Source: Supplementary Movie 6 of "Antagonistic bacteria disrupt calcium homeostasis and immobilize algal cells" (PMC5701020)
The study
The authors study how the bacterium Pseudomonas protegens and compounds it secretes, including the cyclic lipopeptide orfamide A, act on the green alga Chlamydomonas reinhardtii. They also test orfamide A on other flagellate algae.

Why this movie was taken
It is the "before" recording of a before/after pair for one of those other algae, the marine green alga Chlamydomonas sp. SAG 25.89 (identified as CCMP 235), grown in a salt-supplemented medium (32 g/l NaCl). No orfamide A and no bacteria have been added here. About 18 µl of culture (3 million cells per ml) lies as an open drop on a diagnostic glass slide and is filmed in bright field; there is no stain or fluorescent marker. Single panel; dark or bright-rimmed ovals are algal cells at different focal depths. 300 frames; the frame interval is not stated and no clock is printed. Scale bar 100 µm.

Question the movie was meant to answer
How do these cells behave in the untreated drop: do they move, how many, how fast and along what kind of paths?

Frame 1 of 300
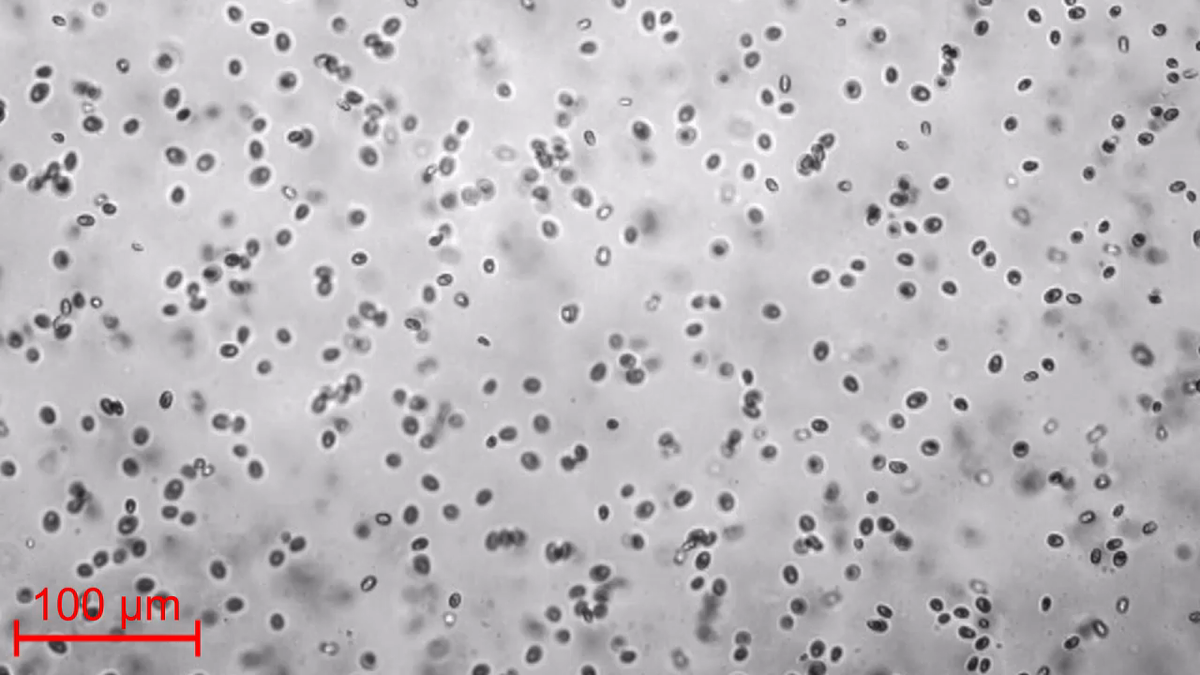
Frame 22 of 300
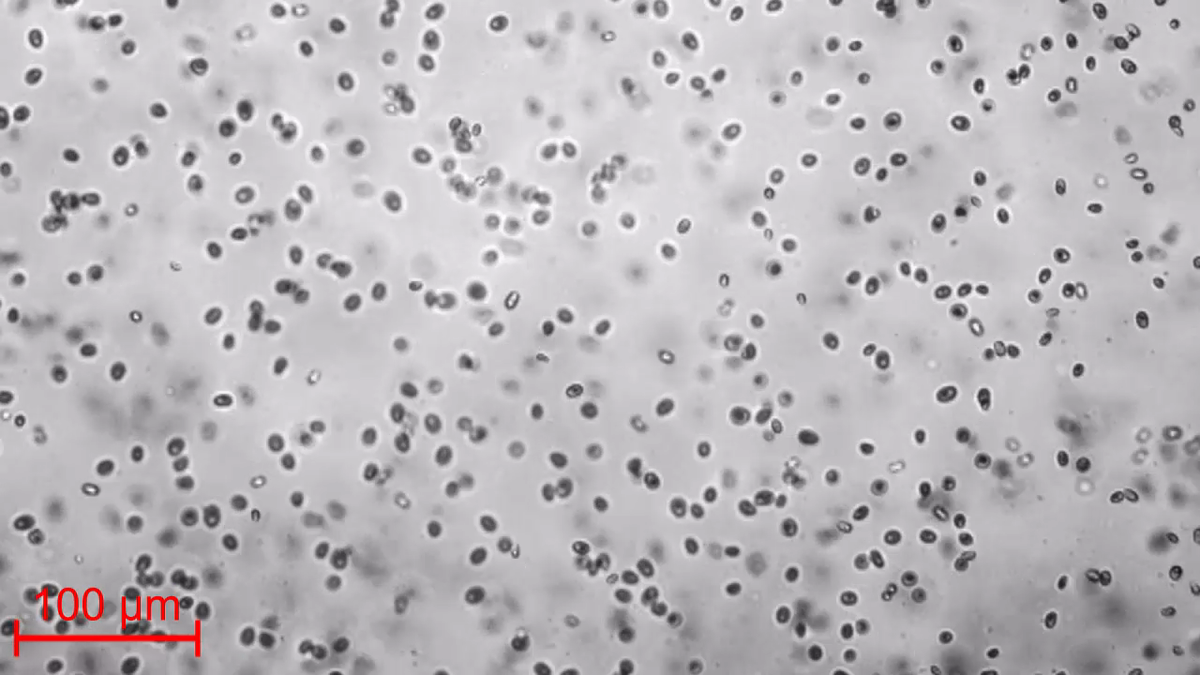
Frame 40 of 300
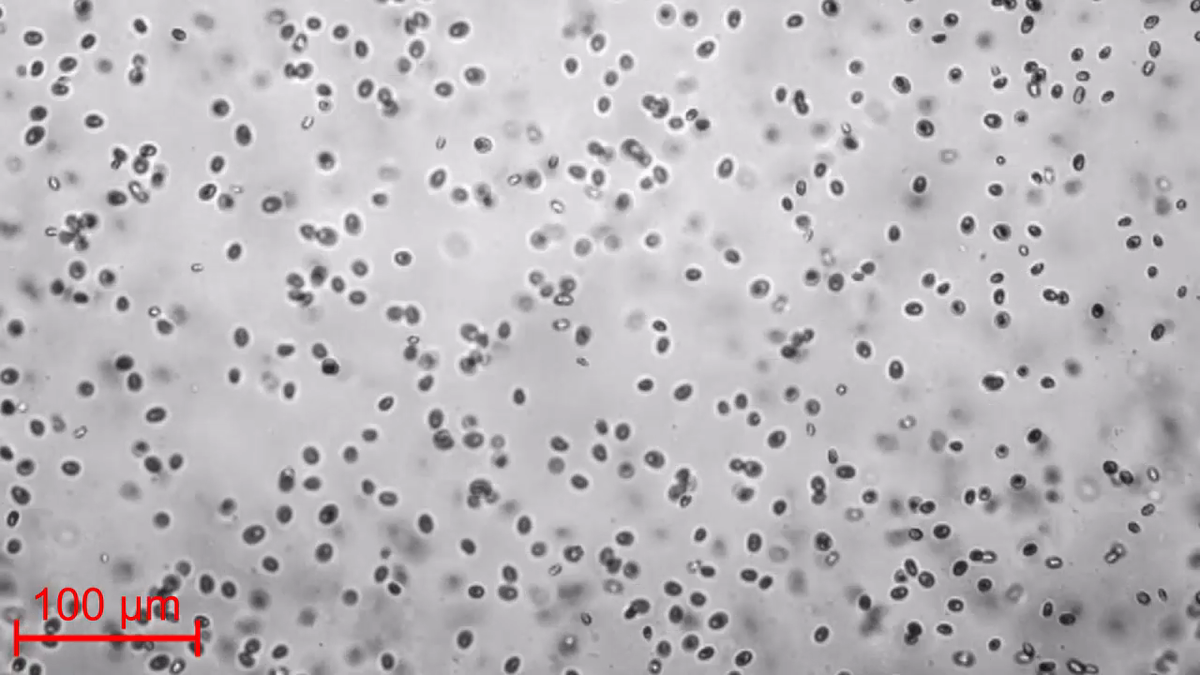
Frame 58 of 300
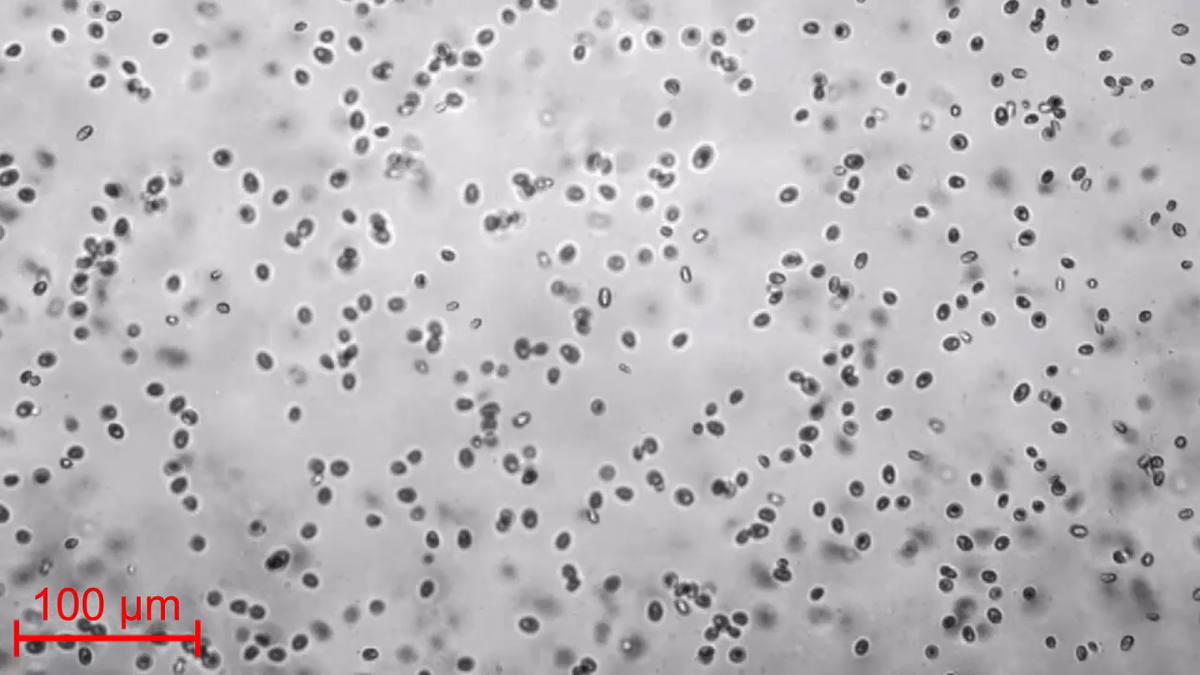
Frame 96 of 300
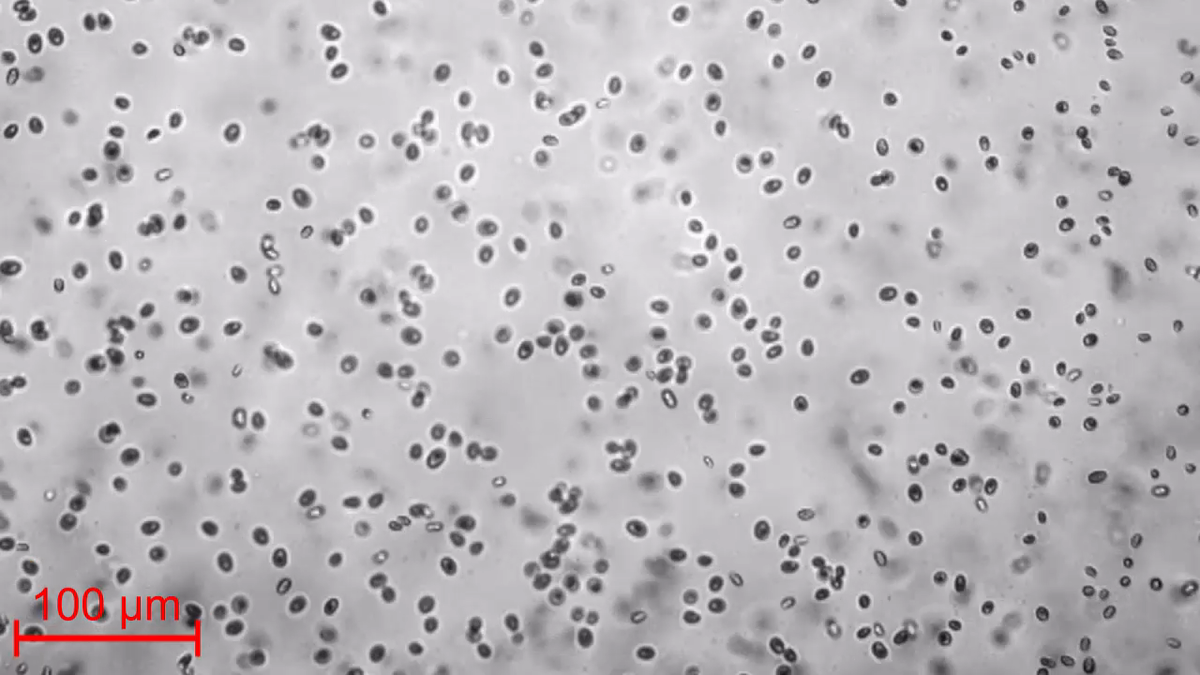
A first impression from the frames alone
Sustained one-handed circling in a body-length loop, in focus for several turns, is hard to explain as helices seen end-on. Seen (tracked in the notes): many dark cells loop about 10 µm across in some seven frames, about nine in ten clockwise as displayed, with the body turning along the path. One cell makes six to seven loops in 25 frames. Inference: if a loop were a free-swimming helix seen end-on, with a total speed like the straight runs (median about 7 µm per frame) and 4-5 µm per frame in the plane, roughly 5 µm per frame would go into depth. Over 25 frames that exceeds 100 µm, so the cell should blur and vanish. Staying sharp suggests little axial progress: cells held at the glass or air surface, or cells with a strongly asymmetric beat. One shared handedness over many cells suggests one interface or one intrinsic chirality, and the minority turning the other way could be at the opposite interface. If so, circling is a second motility state whose share orfamide A might change before arrest.

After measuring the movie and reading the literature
Marine alga circles mostly clockwise in one layer
In one untreated drop, many cells of a marine Chlamydomonas swim in small closed circles, 116 of 120 tight circlers turning clockwise on screen, while freshwater cells filmed in similar drops show no clear bias.

Many cells of the marine Chlamydomonas in this drop swim in circles, and most turn the same way. This is one movie of one drop, with no untreated replicate, no depth calibration and no visible flagella; where the cells sit and why they turn are therefore untested.

I tracked in-focus dark cells over all 300 frames, corrected uneven frame timing and subtracted a shared drift. About 36% of moving 24-frame windows hold more than one loop. Of 120 cells making more than three loops, 116 turn clockwise on screen; of 326 above 1.5 loops, 273 do. The bias is weaker in unselected long tracks: 94 of 128. Tight loops are about 8 µm across and take about six frames.

The longest clean example proved to be one of two cells in close company, so I tested whether circling is paired orbiting. It is not, in general: only 6 of 120 tight circlers keep a close neighbour, and the 85 that are mostly alone split 83 to 2.

With track length matched, the same code gives 0.282 ± 0.016 radians per frame here, against 0.062 ± 0.037 and 0.023 ± 0.024 in two C. reinhardtii movies and 0.039 ± 0.027 in Pedinomonas. After orfamide A too few cells move to judge.

The first reader's inference of little progress into depth is partly supported. The paths are closed and nearly round once drift is removed, and mean focus does not change over a window. The focal layer is also crowded: its 392 detections would need about 0.56 mm of drop depth at the stated density. I infer gathering at an interface. Against this, some long circling runs do change focus, and the speed argument is weaker than stated, because circlers move at 4.6 µm per frame against 5.2 for straight windows. Helices all aligned with the viewing axis remain a live rival. Random helices do not.

Two further suggestions fail: clockwise and counter-clockwise cells look alike, so nothing places the minority at another interface, and turn rates are continuous rather than forming a second state.

The source paper scores only loss of motility for this strain; its one figure of the strain is a phylogenetic tree. The nearest paper I opened reports one-handed circling of C. reinhardtii along trap walls, modelled with unequal flagella (PMC9683786). What is left as new is the strain, the body-length loops in an open drop, and the count: a new case of a known kind.

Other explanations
1. Free helices with axes all aligned along the viewing direction (phototaxis or gravity): about 20-25%. Gives one sense and round projections, and the focus drift of some long runs fits it. Against: circlers are nearly as fast in plane (4.6 µm/frame) as straight swimmers (median 5.2; 150 windows, wide spread), leaving perhaps 2.4 µm/frame axially, still over 50 µm in 23 frames, while mean focus is flat. Focus is uncalibrated, so not excluded.
2. Randomly oriented helices: under 3%; equal senses expected, 116 to 4 seen.
3. Orbiting or stuck pairs: under 5% as the general cause. Tested: 6 of 120 paired, lone cells 83 to 2. True of single cases such as id 5120.
4. Swirling fluid: under 3%; bodies turn along the path and neighbours run differently; the common drift is subtracted.
5. Tracking or timing artefact: under 2%; same code, matched track lengths, near-zero bias in C. reinhardtii.
6. Minority at the opposite interface (first reader): not supported; CW and CCW look alike in darkness, halo and sharpness, though depth was not measured.
7. Discrete second motility state (first reader): not supported; turn rates are continuous. Loop-to-run switching was not scored.

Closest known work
Nearest opened: PMC9683786. Single C. reinhardtii in microfluidic traps circle persistently, mostly CCW in red light and CW in white light, modelled with unequal cis/trans flagella. Same: one-handed circling in a biflagellate. Different: there the circles follow the trap wall; here they are body-length loops in an open drop, in another species.
PMC7617974 (opened): C. reinhardtii rolls and swims left-handed helices through a nonplanar beat with unequal forces; supplies a possible mechanism, no interface circles in the passages read.
Abstract only: PMC5822344 (E. coli mostly CCW at an air-liquid interface); PMC3794946 (Tetrahymena trapped at water-air interface); PMC6357732 (theory of same-handed circle swimmers); PMC9586295 (marine biflagellate at surfaces).
From memory, not found or tested: Huang et al., PNAS 2021, circular swimming of the marine alga Effrenium, possibly closest of all.
Left as new: the strain, the body-length loops, and the measured one-sided count.

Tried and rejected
A gradient detector fragmented tracks and was dropped. A bright-core detector (37 per frame) found weaker clockwise turning, not reversal. Fits without flow subtraction mixed in slow curves and gave 421 CW to 164 CCW windows. The pair hypothesis was tested and rejected as a general cause (a check stopped part-way on a script error and was rerun). Long C. reinhardtii tracks are too few (24 and 20 windows at 14 frames, turning -0.03 in each), hence the matched short-track control. Id 3440 does not keep one sense across its 192 frames; a track-identity error is possible. Searches found no swimming study of this strain.

